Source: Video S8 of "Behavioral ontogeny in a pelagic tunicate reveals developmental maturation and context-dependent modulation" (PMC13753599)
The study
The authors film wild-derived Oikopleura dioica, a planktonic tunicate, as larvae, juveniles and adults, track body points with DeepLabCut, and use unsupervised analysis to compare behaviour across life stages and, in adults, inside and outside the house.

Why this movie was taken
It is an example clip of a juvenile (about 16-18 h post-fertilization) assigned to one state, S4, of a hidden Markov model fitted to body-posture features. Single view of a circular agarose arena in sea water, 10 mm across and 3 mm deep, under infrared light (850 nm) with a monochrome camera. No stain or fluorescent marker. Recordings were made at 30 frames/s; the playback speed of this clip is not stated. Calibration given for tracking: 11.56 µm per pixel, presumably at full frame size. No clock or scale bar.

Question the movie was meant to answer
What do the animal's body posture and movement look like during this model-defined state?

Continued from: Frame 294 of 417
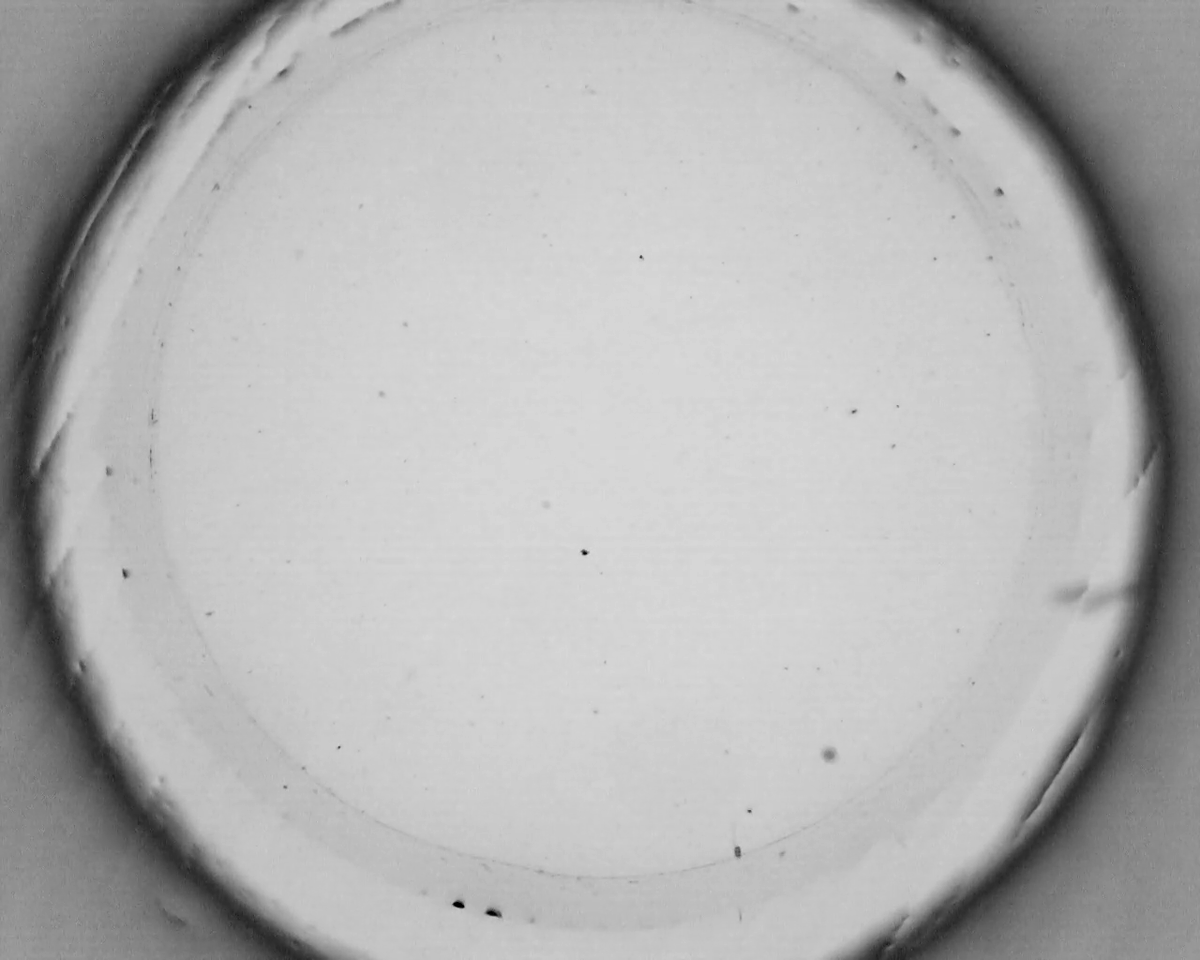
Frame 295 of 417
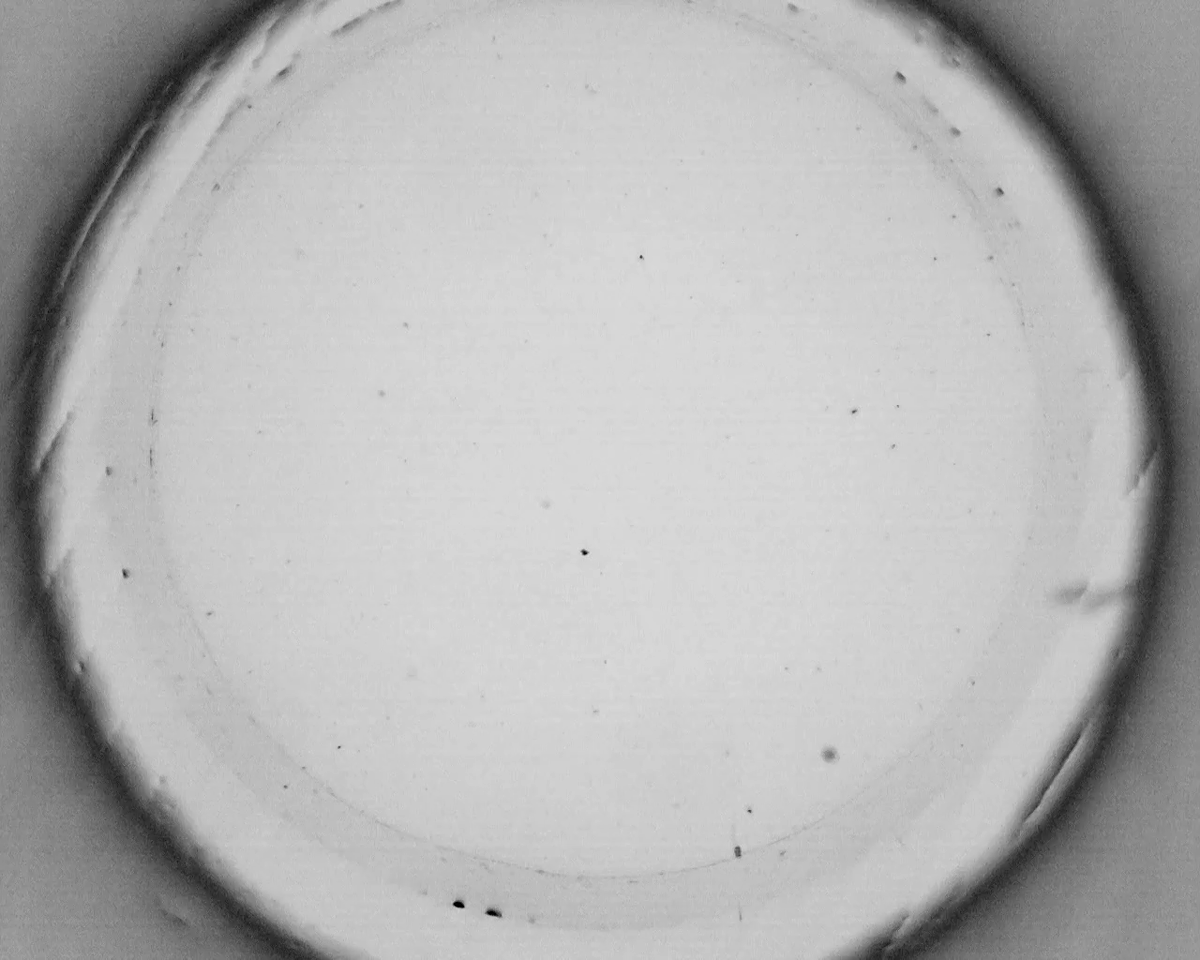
The juvenile stays paused. Only one frame has passed, about 1/30 s if playback matches recording speed, and the trunk keeps its place and heading with no recoil to suggest a tail stroke. A fast stroke could begin within so short a time, so this step adds little about caudal motor output beyond the absence of any visible thrust or turn.

The tail keeps its direction and gentle bow; small differences in its appearance coincide with a change in image texture and do not show muscle bending the notochord. At the pace of the slow backward creep the body would move well under 1 µm in this time, so no shift is expected.

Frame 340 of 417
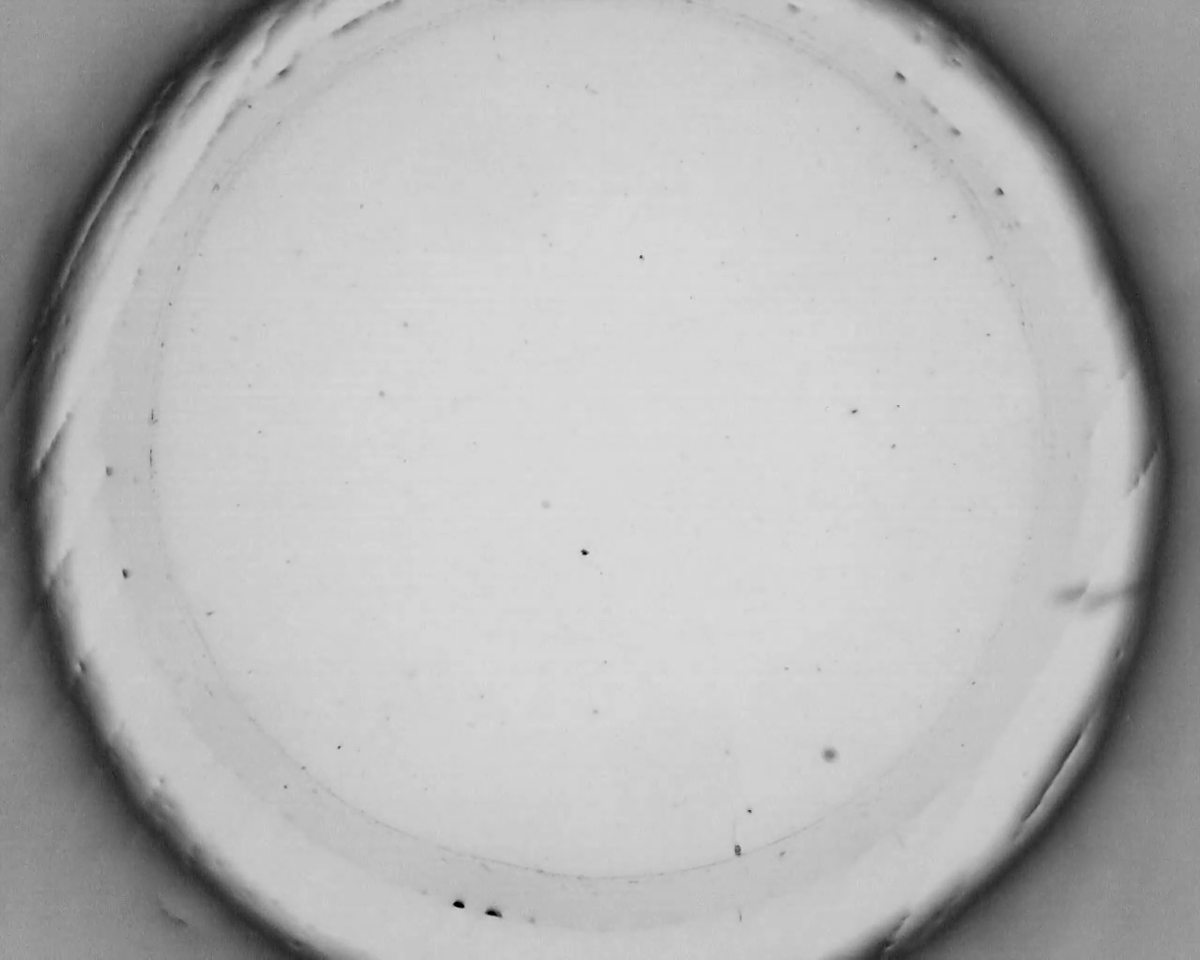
The juvenile stays paused, now for about 10.5 s if playback matches recording speed, and keeps creeping slowly backward. Its trunk moves roughly 15-17 µm nearer the tail side, while the sharp speck beside it and the nearby arena line hold their places. That is under a tenth of its own length per second, with no sudden jump, so it looks like slow passive transport by sinking, tilt or a weak current rather than a burst of muscle-driven thrust. A firm hold on the agarose is unlikely.

The faint tail remains extended behind the trunk, with its gentle bow slightly more pronounced, about 20 µm, and no resolved beat or fold. Its visible end reaches farther from the trunk. The trunk's long axis has also turned a few degrees in the viewing plane, too little and too slowly for a steering stroke. Caudal motor output probably stays below what swimming needs.

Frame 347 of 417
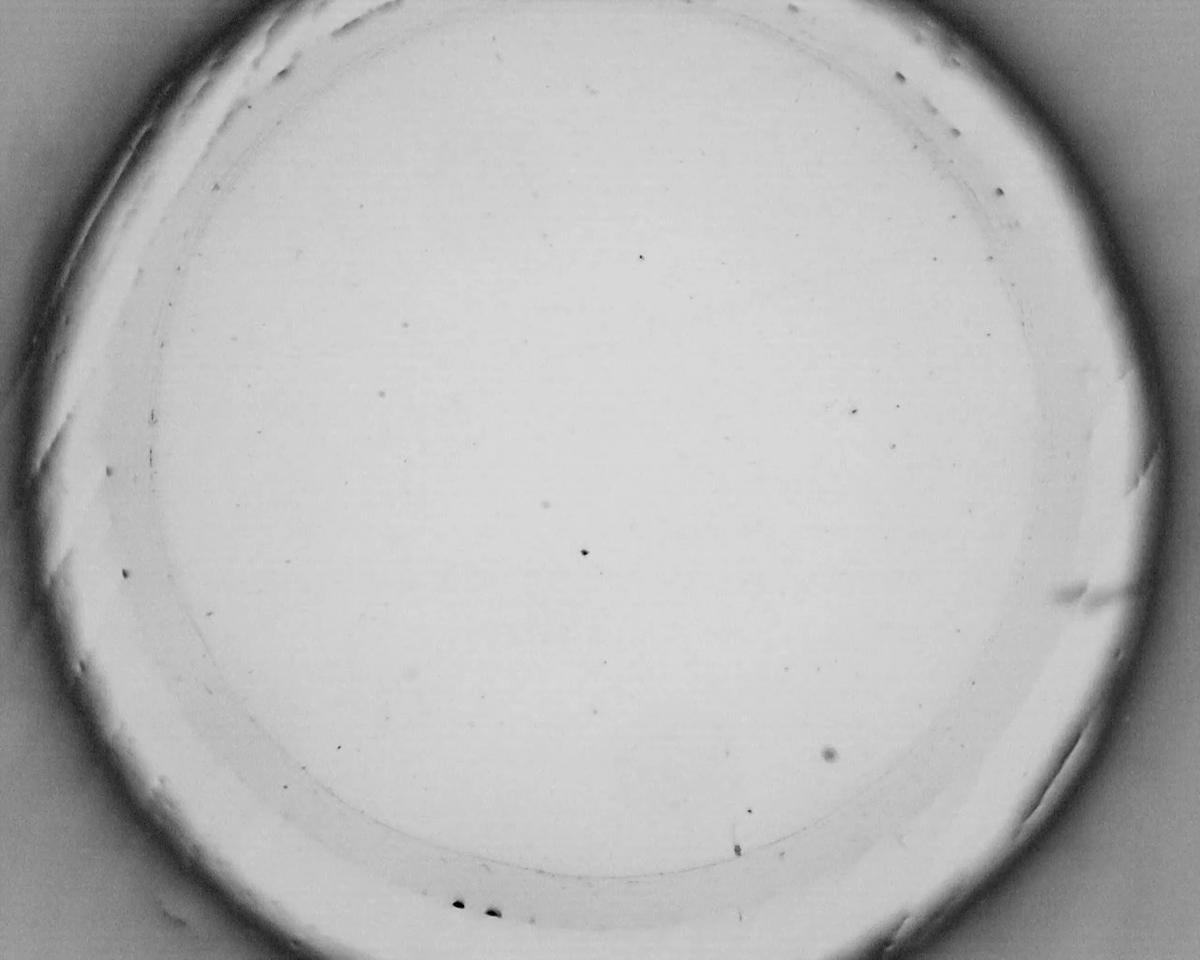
The juvenile stays paused, now for about 10.7 s if playback matches recording speed. Over this quarter second its trunk makes no visible turn, and the faint tail keeps its gentle bow behind it, with no resolved beat or fold. Caudal motor output therefore probably remains too low for propulsion or steering.

The trunk shifts only about 2 µm toward the tail side, what the slow creep would produce in this time, so neither a halt nor a stroke has interrupted it. The trunk stays elongated, but its outline is too coarse to identify the mouth or to show a roll.

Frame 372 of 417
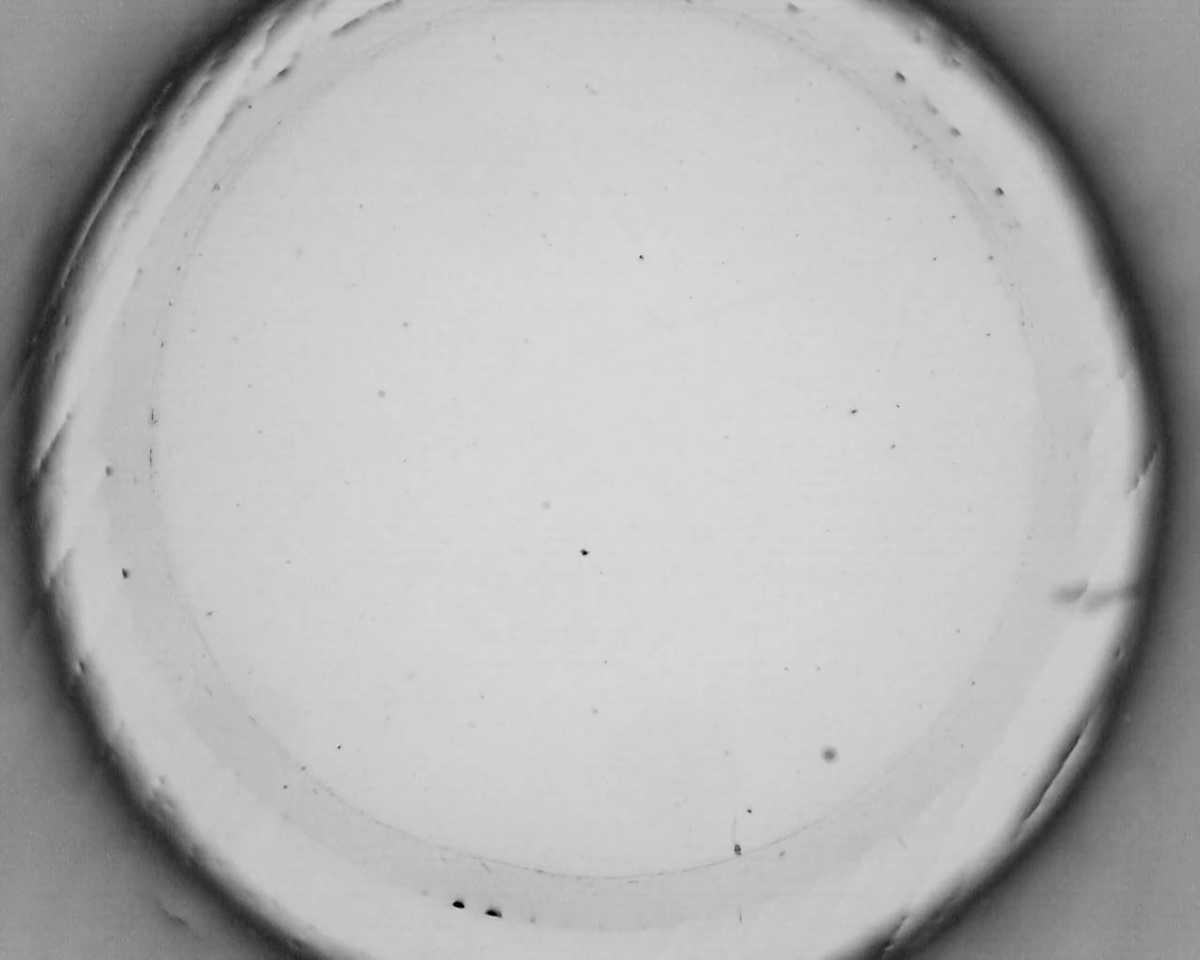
The juvenile stays paused, now for about 11.5 s if playback matches recording speed, with no swim stroke, fold or turn resolved. Its tail is clearer, visible for a little over two trunk lengths, and keeps the gentle bow it has held for several seconds. Such a standing bend could reflect the tail's attachment, the notochord's resting shape or slightly unequal muscle tone. The tail darkens while fixed specks do not, so its orientation or depth is probably still changing slowly. Caudal motor output still probably falls short of propulsion.

The trunk slides about 9 µm nearer the tail side, continuing the slow passive creep. A pale area inside it could be a gut or pharyngeal cavity, but is too small to identify.

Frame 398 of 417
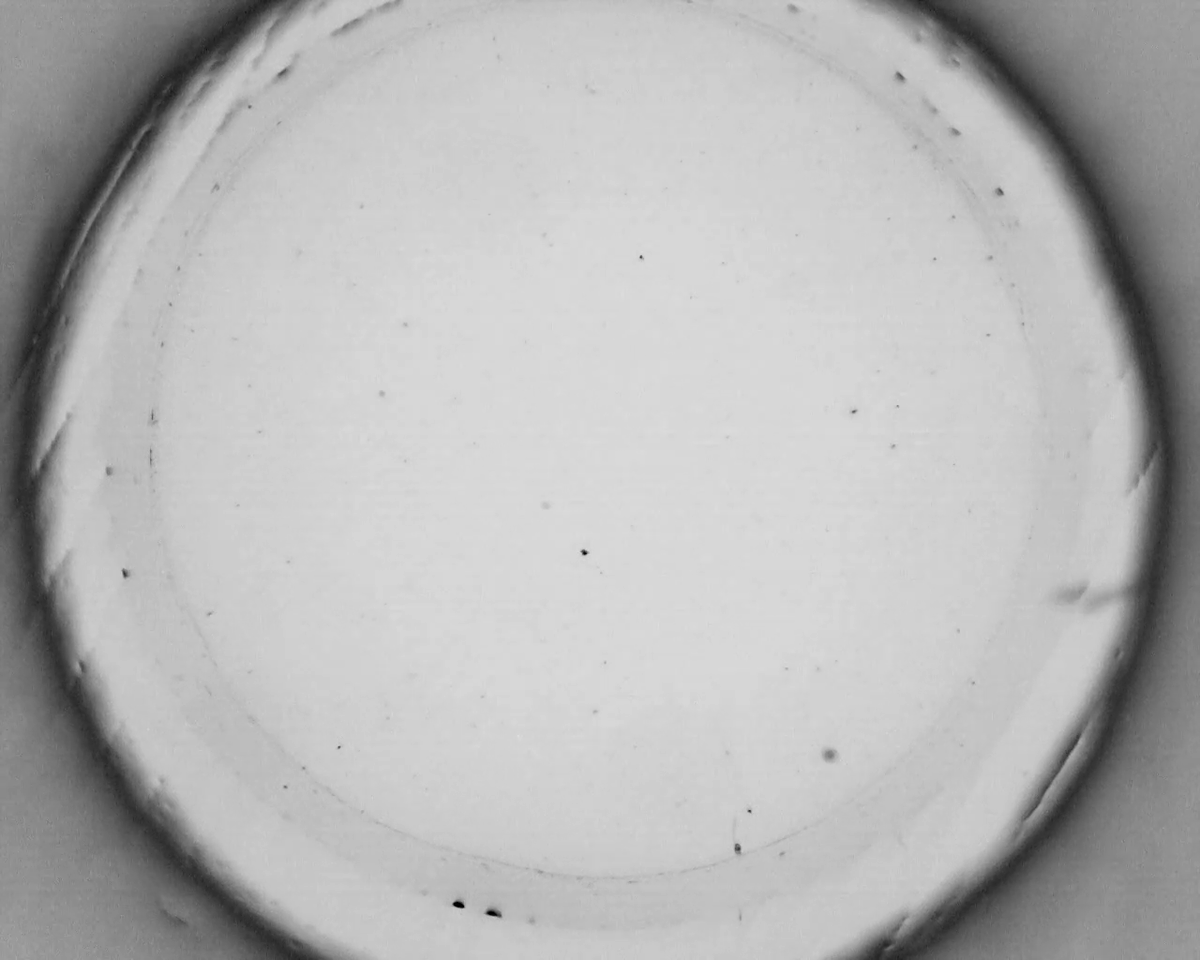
The juvenile stays paused, now for about 12.4 s if playback matches recording speed, and is still being carried slowly backward. Its trunk sits roughly 10 µm nearer the tail side, while the sharp speck beside it and the arena line hold their places. Passive transport by sinking, tilt or a weak current remains the likeliest cause of the steady creep, though weak tail or ciliary activity cannot be excluded as a contributor.

The tail keeps the same gentle bow behind the trunk, whether it comes from the tail's attachment, the notochord's resting shape or uneven muscle tone. Its middle part has become darker, and the trunk appears slightly shorter than before, so the body may still be rolling or tipping a little. No resolved beat, turn or fold accompanies this, and the caudal motor circuit probably still falls short of propulsive drive.

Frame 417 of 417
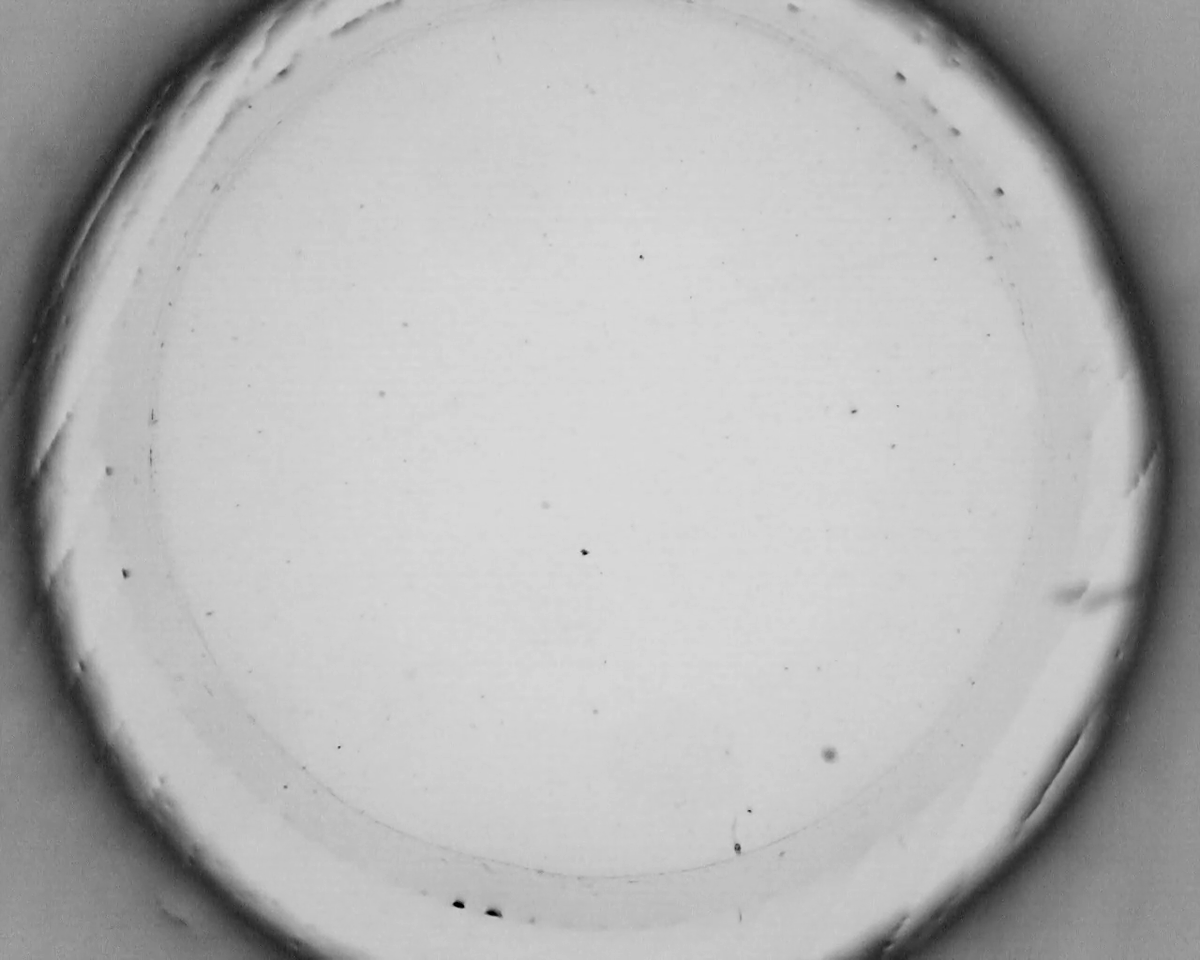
The juvenile ends the clip still paused, about 13 s after its opening swim if playback matches recording speed, with no new stroke in these frames. Its trunk neither turns nor travels under tail thrust, and slides only about 5 µm more toward the tail side, close to the usual pace of its slow creep. The tail keeps its extended direction and its gentle bow, now about 20-25 µm, though the cause of the bow remains open: tail attachment, notochord shape or uneven muscle tone.

The clip therefore associates S4 mainly with a long pause, tail held out behind the trunk, probably with little propulsive drive from the caudal motor circuit, while the body is slowly and probably passively carried backward and tipped. The opening swim may be a lead-in. One animal cannot show whether this is rest, an interval between swim bouts or a response to the margin, and weak non-propulsive muscle activity would go unseen.

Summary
An *Oikopleura* juvenile swims by bending a muscular tail stiffened by a notochord. In other work, motor neurons in the caudal ganglion and nerve cord drive this bending. Here, if playback matches the 30 frames/s recording, the animal swims trunk-first for about 0.65 mm in 0.4 s, with the tail in a new place almost every frame. The tail then sweeps past the trunk, and the animal backs up, pivots to face the arena margin and stops by about 0.7 s, with almost no coasting, as expected where drag dominates inertia.

It stays paused from there to the end at 13.9 s, with the tail extended behind the trunk and no resolved beat, fold or sharp turn. Motor drive was probably too low for propulsion.

The pause was not static. From the stop onward the trunk slides tailward at a steady 10 µm/s or so, about 0.14 mm in all, just over one trunk length. Nearby specks stay fixed, so firm attachment is unlikely. Meanwhile the trunk changes from round and dense to longer, narrower and paler, and the tail can be followed farther out, probably because the body slowly tips from a partly end-on view toward side view.

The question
The movie answers partly. It shows S4 mainly as a prolonged pause: tail extended, at first nearly straight and later gently bowed, heading almost constant (the trunk axis turns by perhaps 10°), and only slow tailward displacement. Frames 22-417 show the pause; frames 90, 200, 295 and 417 show the changing view of the body and the accumulated displacement. Frames 1-21 show a swim and turn that may be a lead-in or part of the state, because its limits are unmarked.

Another clip of the same study (mmc17) overlaps this recording from about frame 211 and runs slightly longer. In it the tail beats and the trunk jumps about two frames after this clip ends. The pause therefore lies between two bouts of swimming. Because the second half of this clip also appears in a clip listed separately, one clip should not be taken as one pure state.

The tail is too faint to exclude weak beating or measure joint angles, though it flickers little more than the empty water beside it, while the opening strokes stand out clearly. Depth is hidden. One animal cannot establish what is typical of S4, or whether the margin prolonged the pause.

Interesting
1. The paused juvenile moves backward at about 10 µm/s, starting as soon as it stops. The displacement is certain if the spatial calibration and playback speed hold; its cause is not. A slender body sinking obliquely slides toward its lower end, so a tail hanging lower than the trunk is one guess; a weak current, ciliary activity or weak tail movement could also contribute. Neutral tracer particles, side-view imaging and immobilized controls would separate these.

2. The trunk goes from about 0.11 × 0.09 mm and dark to about 0.14 × 0.07 mm and pale-centred near frames 265-295, then shortens somewhat. The change is real, since fixed specks keep their darkness. Slow pitching, perhaps with some roll, is the likeliest cause, with moderate confidence; a change of focus could add to it. Two-angle imaging could measure orientation, and statocyst disruption could test gravity sensing.

3. The tail shows a gentle bow from about frame 200 onward, growing to about 20-25 µm by the end and never reversing. It could reflect tail attachment, notochord shape, unequal muscle tone, or a curved tail coming into side view. Confidence that the bow is real is good; its cause is open. High-speed magnified imaging with muscle calcium reporters, before and after muscle relaxation, would distinguish active from passive bending.

